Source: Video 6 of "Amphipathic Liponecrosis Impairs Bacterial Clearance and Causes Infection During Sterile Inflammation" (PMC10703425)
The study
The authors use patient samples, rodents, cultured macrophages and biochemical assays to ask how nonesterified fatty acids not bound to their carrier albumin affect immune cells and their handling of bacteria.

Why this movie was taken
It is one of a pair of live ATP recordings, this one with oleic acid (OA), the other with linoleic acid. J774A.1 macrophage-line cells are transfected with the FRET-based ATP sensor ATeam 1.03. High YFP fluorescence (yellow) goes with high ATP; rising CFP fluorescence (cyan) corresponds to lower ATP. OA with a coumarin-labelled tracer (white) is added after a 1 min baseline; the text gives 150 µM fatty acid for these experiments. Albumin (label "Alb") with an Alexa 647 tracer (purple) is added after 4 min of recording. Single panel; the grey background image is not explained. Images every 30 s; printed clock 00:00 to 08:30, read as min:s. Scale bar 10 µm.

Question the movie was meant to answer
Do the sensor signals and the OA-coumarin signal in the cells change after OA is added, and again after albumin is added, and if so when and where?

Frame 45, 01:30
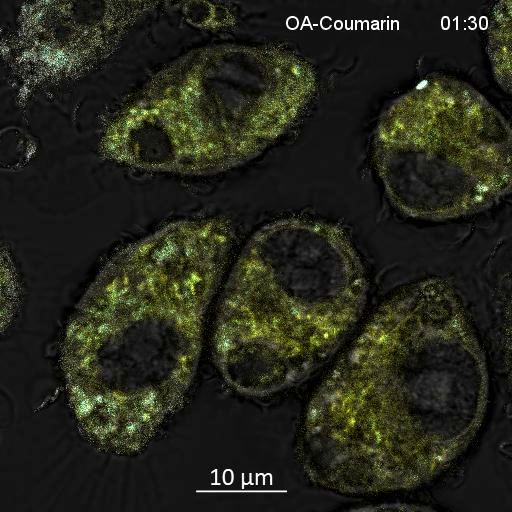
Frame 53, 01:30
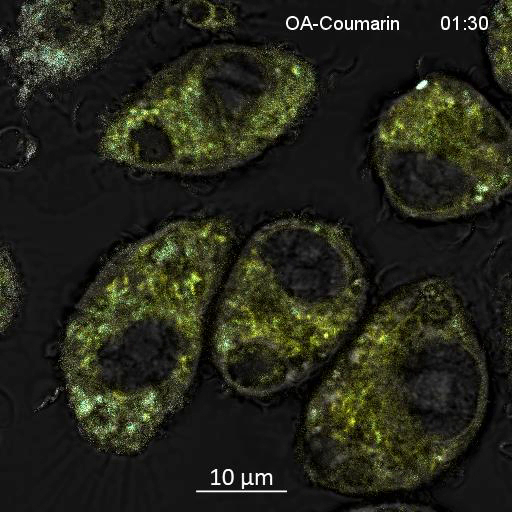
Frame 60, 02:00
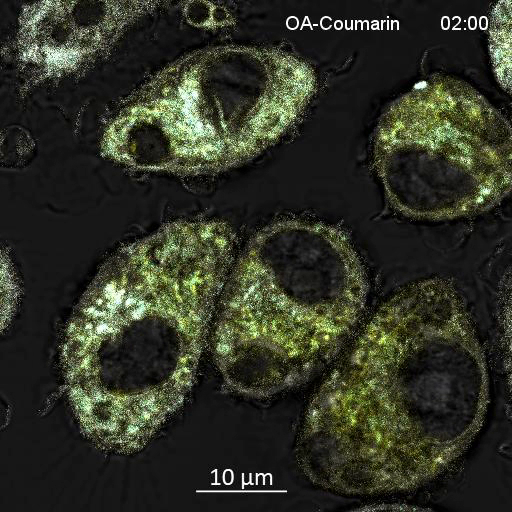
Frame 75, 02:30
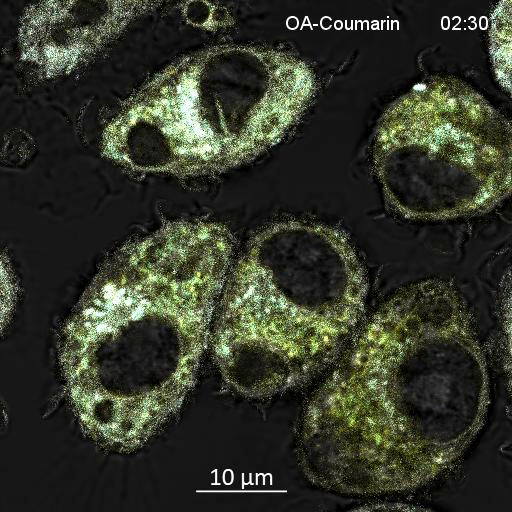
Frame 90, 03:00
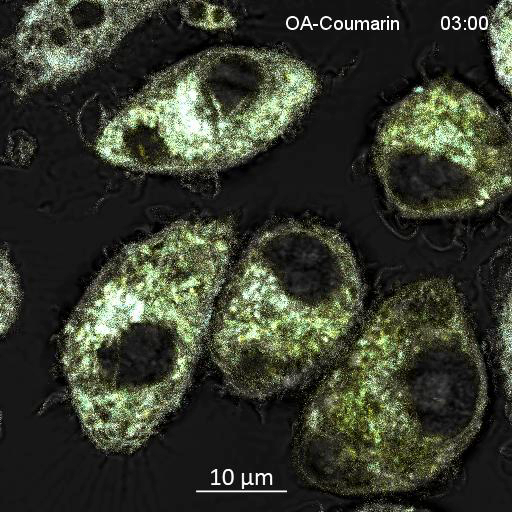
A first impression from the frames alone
CFP-like signal and OA tracer seem to follow different paths on the way in and on the way out. During loading, cytoplasm with only modest tracer already shows a clear CFP-like shift, for example the spindle and left cells at 01:30. At 04:00, perinuclear patches still hold obvious OA-coumarin, yet they look neutral over YFP with little CFP-like signal. If the CFP-like rise were only coumarin leaking into that channel, it should return along the same curve. A loop would leave room for a real sensor change: ATP falling early in loading and recovering before the tracer has gone. Alternatives are display saturation at peak load, the focus change at 04:00, or a different coumarin spectrum once OA sits in other membranes or on albumin. The summary treats the paired rise and fall as mostly spillover, and this loop could separate the two readings.

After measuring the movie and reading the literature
Cyan sensor colour loop is probably optical
In all five cells measured, the cyan signal follows a different path when labelled oleic acid enters than when albumin removes it, but the yellow signal shifts the same way, so the loop is better explained by tracer light and imaging effects than by early ATP loss and recovery, although a hidden ATP change cannot be excluded.

The question is whether ATP falls early as oleic acid enters macrophages and recovers before the fatty acid has left. The first reader saw a cyan (low-ATP) shift ahead of the tracer on the way in and missing on the way out. The decisive tests (raw channels, untransfected cells, an ATP-insensitive sensor, unlabelled oleic acid) cannot be run on this file, so the cause below is a judgement.

The colour loop is real. I split display colours into CFP-like, YFP-like and tracer parts and compared each small area of cytoplasm with itself at equal tracer. In 5 of 5 cells the cyan shift was smaller at 04:00 than during loading, by 4.1 to 10.1 units. Saturation and purple light inside cells do not explain it. The outward path rests mainly on one image, which also changes focus.

The ATP reading is not supported. In this sensor less ATP means more CFP and less YFP. In 5 of 5 cells both signals rose at 01:30, and both lay below the loading path at 04:00. Signals moving together suggest added and lost light. The YFP drop at 04:00 could be bleaching or focus, so the early limb is the stronger test.

The linoleic acid movie repeats the loop. There, medium outside cells turned CFP-like when albumin arrived, and areas with almost no visible sensor looped in 5 of 5 evaluable cells. Their early limb is firm; the late one fades when edges are excluded. Some results go the other way: sensor-rich areas at 04:30 had less cyan and more yellow than the steady curve, as ATP recovery would give; in oleic acid, medium tracer gave no cyan; and the oleic acid movie has only six sensor-poor areas, too few to test.

The Methods fit leakage: 405 nm light and a 455-550 nm CFP window should collect coumarin (established knowledge), with no correction found. Why leakage should loop is untested: tracer scanned seconds before the sensor channels, a coumarin spectrum that changes with its surroundings, or sensor signal lost at 04:00.

The paper plots CFP/YFP (Fig 3F) and tracer (Fig 2I) in separate experiments, never against each other. By eye the ratio falls more slowly than tracer, opposite to early recovery. Supplemental Fig 6 and the movie page add no sensor data. Its separate luminescence ATP assay (Fig 3D) is untouched. The nearest opened paper, PMC10562930, already warns that extra light in both windows distorts FRET ratios.

Verdict: a real pattern in five cells, probably optical; a hidden ATP change is not excluded.

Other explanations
1) Real ATP loop (early fall, early recovery) producing the pattern: about 0.08. For: Video 6 loop is strong in 5 of 5 sensor cells and its sensor-poor control has no power; Video 5 at 04:30 moves in the FRET direction. Against: Y co-moves with C in 5 of 5 cells on both limbs; the early limb appears in sensor-poor areas of Video 5; Fig 3F falls more slowly than Fig 2I (by eye, separate experiments), the opposite of early recovery. 
2) Coumarin spectrum changing with surroundings, about 0.25 as a main contributor within the optical reading. For: Video 5 rims are cyan and inner patches whiter; C in the W 20-35 bin drifts from 10.0 to 6.0 during loading; coumarins are environment-sensitive (PMC6253935, abstract only). Cannot be separated from scan order here. 
3) Bleaching, focus change and display black level, about 0.25 as a main contributor to the 04:00 limb. For: Y falls about 11 units at 04:00 and does not return; Video 5 medium c/w falls from 0.68 to 0.31 as w falls. Against: does not explain the 01:30 excess. 
4) Display saturation alone, low: it bends the peak, but the loop survives the <3% cut.

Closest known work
Nearest opened: PMC10562930, metabolic FRET sensors in fly tissue; non-sensor light in donor and acceptor windows made ratio maps follow sensor expression and needed pixel unmixing. Same: extra light in CFP/YFP windows distorts a FRET ratio. Differs: static autofluorescence, not an added tracer, and no in/out loop. Left as new: only this specific instance. 
PMC10703425 (source, opened): same movie, CFP rise and fall read as ATP; no loop analysis. 
PMC11064498 (opened, passages): ATeam in Plasmodium; warns of drug-sensor interaction artefacts and tests recombinant sensor; different cause. 
PMC9941493 (abstract only): autofluorescence- and spillover-corrected FRET. 
PMC6253935 (abstract only): coumarin emission depends on environment.

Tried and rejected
Purple albumin haze: rejected inside cells (nuclei C about 0); my first, misplaced regions were contaminated and discarded. Saturation alone: rejected by the <3% cut. Within-image scan gradient: medium at 04:00 has no steady top-to-bottom trend in Video 6 (albumin fraction 0.67-0.74), so it gives no support for, or test of, the scan-order idea. Top-left sensor-poor cell: C rises 3-5 with W +25 to +53 in one region and under 1 in another; both are albumin-contaminated at 04:00, so it cannot test the loop. Sensor-poor tiles in Video 6: only 6, not informative.

